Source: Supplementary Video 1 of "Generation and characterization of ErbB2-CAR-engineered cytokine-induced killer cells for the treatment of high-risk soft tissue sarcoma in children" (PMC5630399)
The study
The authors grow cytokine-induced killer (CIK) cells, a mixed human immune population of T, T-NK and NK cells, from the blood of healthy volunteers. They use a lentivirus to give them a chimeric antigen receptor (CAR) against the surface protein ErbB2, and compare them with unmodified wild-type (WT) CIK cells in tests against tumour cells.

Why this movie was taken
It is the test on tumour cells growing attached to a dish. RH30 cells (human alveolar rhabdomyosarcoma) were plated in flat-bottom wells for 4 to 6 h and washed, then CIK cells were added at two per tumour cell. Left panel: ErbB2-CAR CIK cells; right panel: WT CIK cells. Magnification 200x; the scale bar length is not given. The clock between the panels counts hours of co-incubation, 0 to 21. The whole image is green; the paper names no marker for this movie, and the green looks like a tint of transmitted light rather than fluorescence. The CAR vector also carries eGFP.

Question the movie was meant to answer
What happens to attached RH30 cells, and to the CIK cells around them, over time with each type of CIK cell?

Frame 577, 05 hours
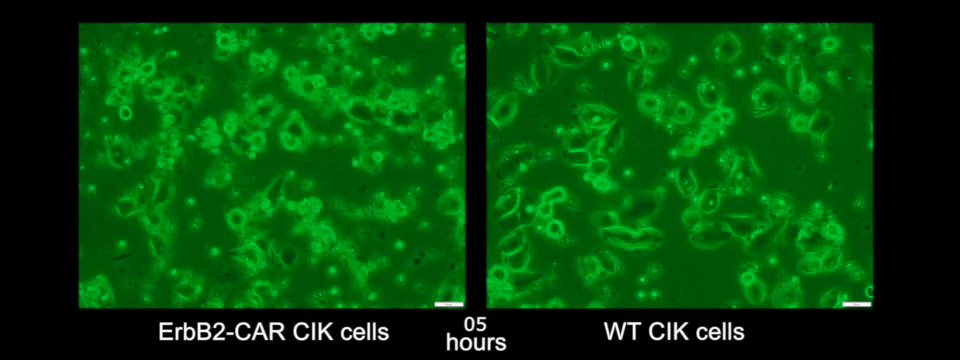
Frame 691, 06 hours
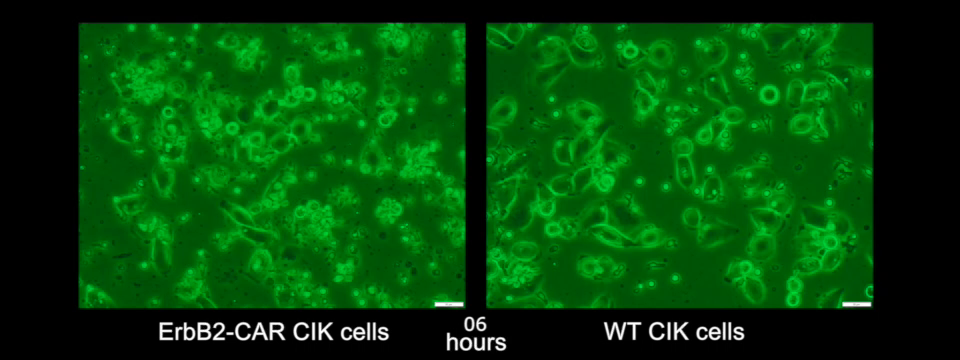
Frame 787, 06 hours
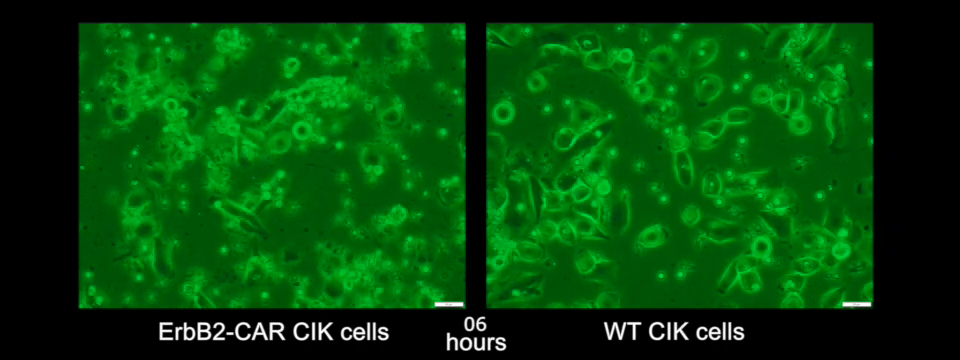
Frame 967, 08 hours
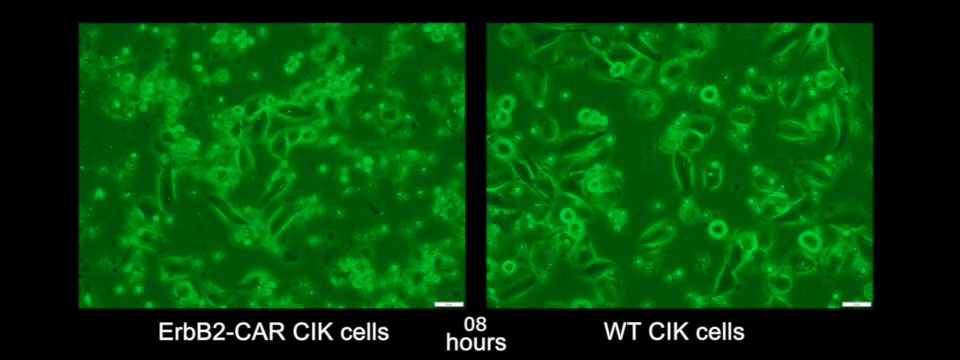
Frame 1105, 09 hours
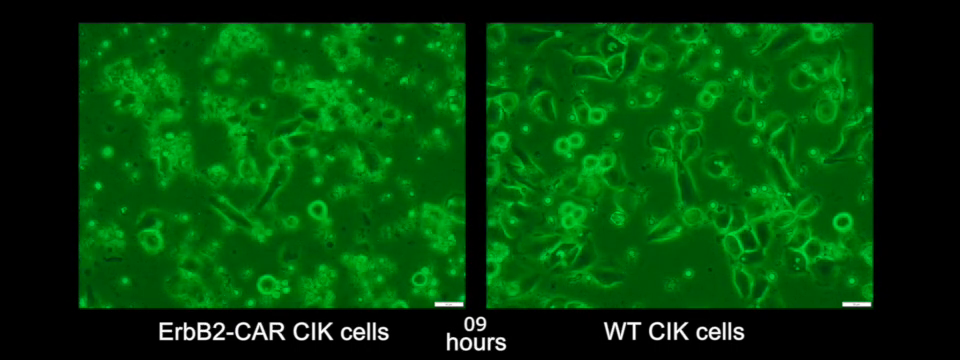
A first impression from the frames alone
A lone round cell shrinks, then turns into a beaded cluster. Seen: an oval, tumour-sized cell near hour 6 becomes a smaller, sharp-rimmed ring that stays almost in place, with few small cells near it in the samples, until about hour 8, when it looks like a tight group of small beads. Established: shrinkage followed by fragmentation is a typical apoptotic sequence. Inference: this may be one of the clearest death candidates in the movie, because no dense clump covers it; absence of a lymphocyte at the end would suggest a hit delivered earlier. Alternatives are a small mitosis or lymphocytes landing on it. The notes do not follow this cell.

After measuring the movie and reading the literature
A lone cancer cell shrinks, writhes, then bursts
In the dish with engineered killer cells, one uncovered cancer-sized cell pulls into a small ball, writhes for about an hour, becomes round again and then turns within about three minutes into a pale ghost, which looks like cell suicide ending in membrane rupture, although no death marker was used.

The cause and the death pathway cannot be tested in this movie: effectors are unlabelled and there is no caspase or membrane dye. What follows describes one cell.

The first reader saw a lone oval cell in the CAR well become a small ring and then a beaded cluster. Stepped every 2.6 minutes, the change is real, but the 'beads' were misread and the decisive event lies after the stated window.

Until 6.5 h the cell is oval and lengthens. It contracts, and from 7.0 to 8.2 h is a quiet, sharp ring, fixed within about a pixel. For the next hour it throws out and withdraws lobes and drifts, but stays one body. By 9.3 h it is round again and smaller. Between frames 1101 and 1106 its bright halo vanishes in one step, leaving a wider, pale, vacuolated ghost. The drop, 54 grey levels, lies beyond all 731 steps of ring cells in this well and all 1192 in the WT well (maximum 17). The surroundings keep their sharpness, and drift and splices are excluded.

Neighbouring cells show what division looks like: larger rings that split into two equal ones within 5-10 frames. This cell yields no daughters.

Contraction, blebbing, re-rounding and sudden collapse closely match the label-free description of apoptosis ending in secondary necrosis (PMC6994697). T cells are known to take targets through these two stages (PMC9043813). The apoptotic reading is thus supported as morphology, with a lytic ending added.

The idea of a killer-cell hit is weaker. A small body lies on the cell just before contraction. But the heaviest later contact, at 836-856, was followed by nothing for about 50 minutes, and contact just before blebbing was no greater. I put a CIK cause at one half.

The final collapse was judged in 4 of 57 ring tracks in the CAR well and 1 of 88 in the WT well, unblinded; the difference is not significant (p = 0.078). The full sequence was established in one cell.

The paper states only that CAR cells kill attached RH30 cells within hours and plots bulk lysis. What remains new is the setting and the timings. One unusual reading, an early attack survived and death six hours later, resembles additive damage (PMC8410835) but rests on uncertain backward tracking. Labelled effectors, a caspase-3/7 reporter and propidium iodide would decide.

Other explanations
1. Normal mitosis (about 0.02). For: round refractile cell; neighbours do divide. Against: mitotic neighbour B has crest radius mostly 7.5-8.5 px against 5-5.5, and neighbours split into two equal rings in 5-10 frames; this cell yields no daughters and becomes a ghost. Fresh daughters look about as small as this ring, so size alone does not settle it. Mitotic death or failed division: about 0.05.
2. Lymphocytes landing on an intact cell, making the 'beads' (about 0.04). For: small cells touch it. Against: the lobes belong to one body that re-rounds smaller and then collapses.
3. A large CIK blast or other motile cell that dies (about 0.08). For: shape changes and drift at 946-1061. Against: traced back to an oval, elongating tumour-sized cell at 661-751.
4. Focus, splice or compression artefact (under 0.01): checks.
5. Primary lysis or pyroptosis without apoptosis (about 0.07). For: sudden ghost. Against: contraction and long blebbing first. A gasdermin part in the final rupture cannot be judged.
6. Death of this form but not caused by CIK cells (about 0.5 as to cause). For: stronger contact without response; one WT ring-to-ghost and one WT lumpy ball. Against: the cell sits in a well where attached cells are being lost, and a small body lies on it just before contraction.

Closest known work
Nearest: PMC6994697 (opened at passages). Same order: rounding and loss of contact, 'dance of death' blebbing, fused apoptotic bodies, rupture as secondary necrosis. Differs: drug-treated prostate lines, quantitative phase, caspase and PI labels. What is left as new: only the setting, one RH30-like cell with CAR-CIK cells, and its timings.
PMC9043813 (opened at passages): human CTL kill NALM6 by apoptosis then secondary necrosis with sudden signal drop and swelling. Differs: suspension leukaemia target, caspase FRET.
PMC5216131 (opened at passages): blebbing to ballooning through DFNA5/GSDME; a candidate mechanism, untested here.
PMC8410835 (opened at passages): CTL contacts cause reversible damage that adds up; lag from binding to death 1.8 +/- 1.5 h in fibroblast targets. Uses damage reporters.
PMC11831232 and PMC7641627 (searched for death and video terms): related CAR-CIK rhabdomyosarcoma papers; no such sequence in the passages found.
PMC10101951 (abstract only): mitochondrial apoptosis in CAR T killing.

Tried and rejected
- CIK contact as trigger of the blebbing: annulus test came out against it (836-856: 0.13-0.23; 936-951: 0.09-0.15). My earlier emphasis on the 936-946 contact is withdrawn.
- CAR-specific rate of collapse: 4 of 57 against 1 of 88, Fisher p = 0.078, unblinded, one well each, only the 10 top-ranked per well viewed. No claim. CAR cases at 761-766, 1101-1106, 1436-1441, 1696-1701; the 1436 case lies in a crowd and is the least certain. WT case at 796-806.
- Raw halo-drop count (6 CAR, 3 WT above 35) rejected as a death count: moving cells also score.
- A second candidate ring (302,140) divides into two equal rings at 861-871; kept as a mitosis control.
- First segmentation failed; redone locally. It cannot size the ghost (13 px residues), and mitotic areas merge neighbours, so neither is used.
- Ring fit failed on neighbour A, the daughters and one frame of neighbour B (radius about 2); only neighbour B radii are used.
- A lumpy cell at the lower edge (1391-1606) is cut off by the border; not counted.

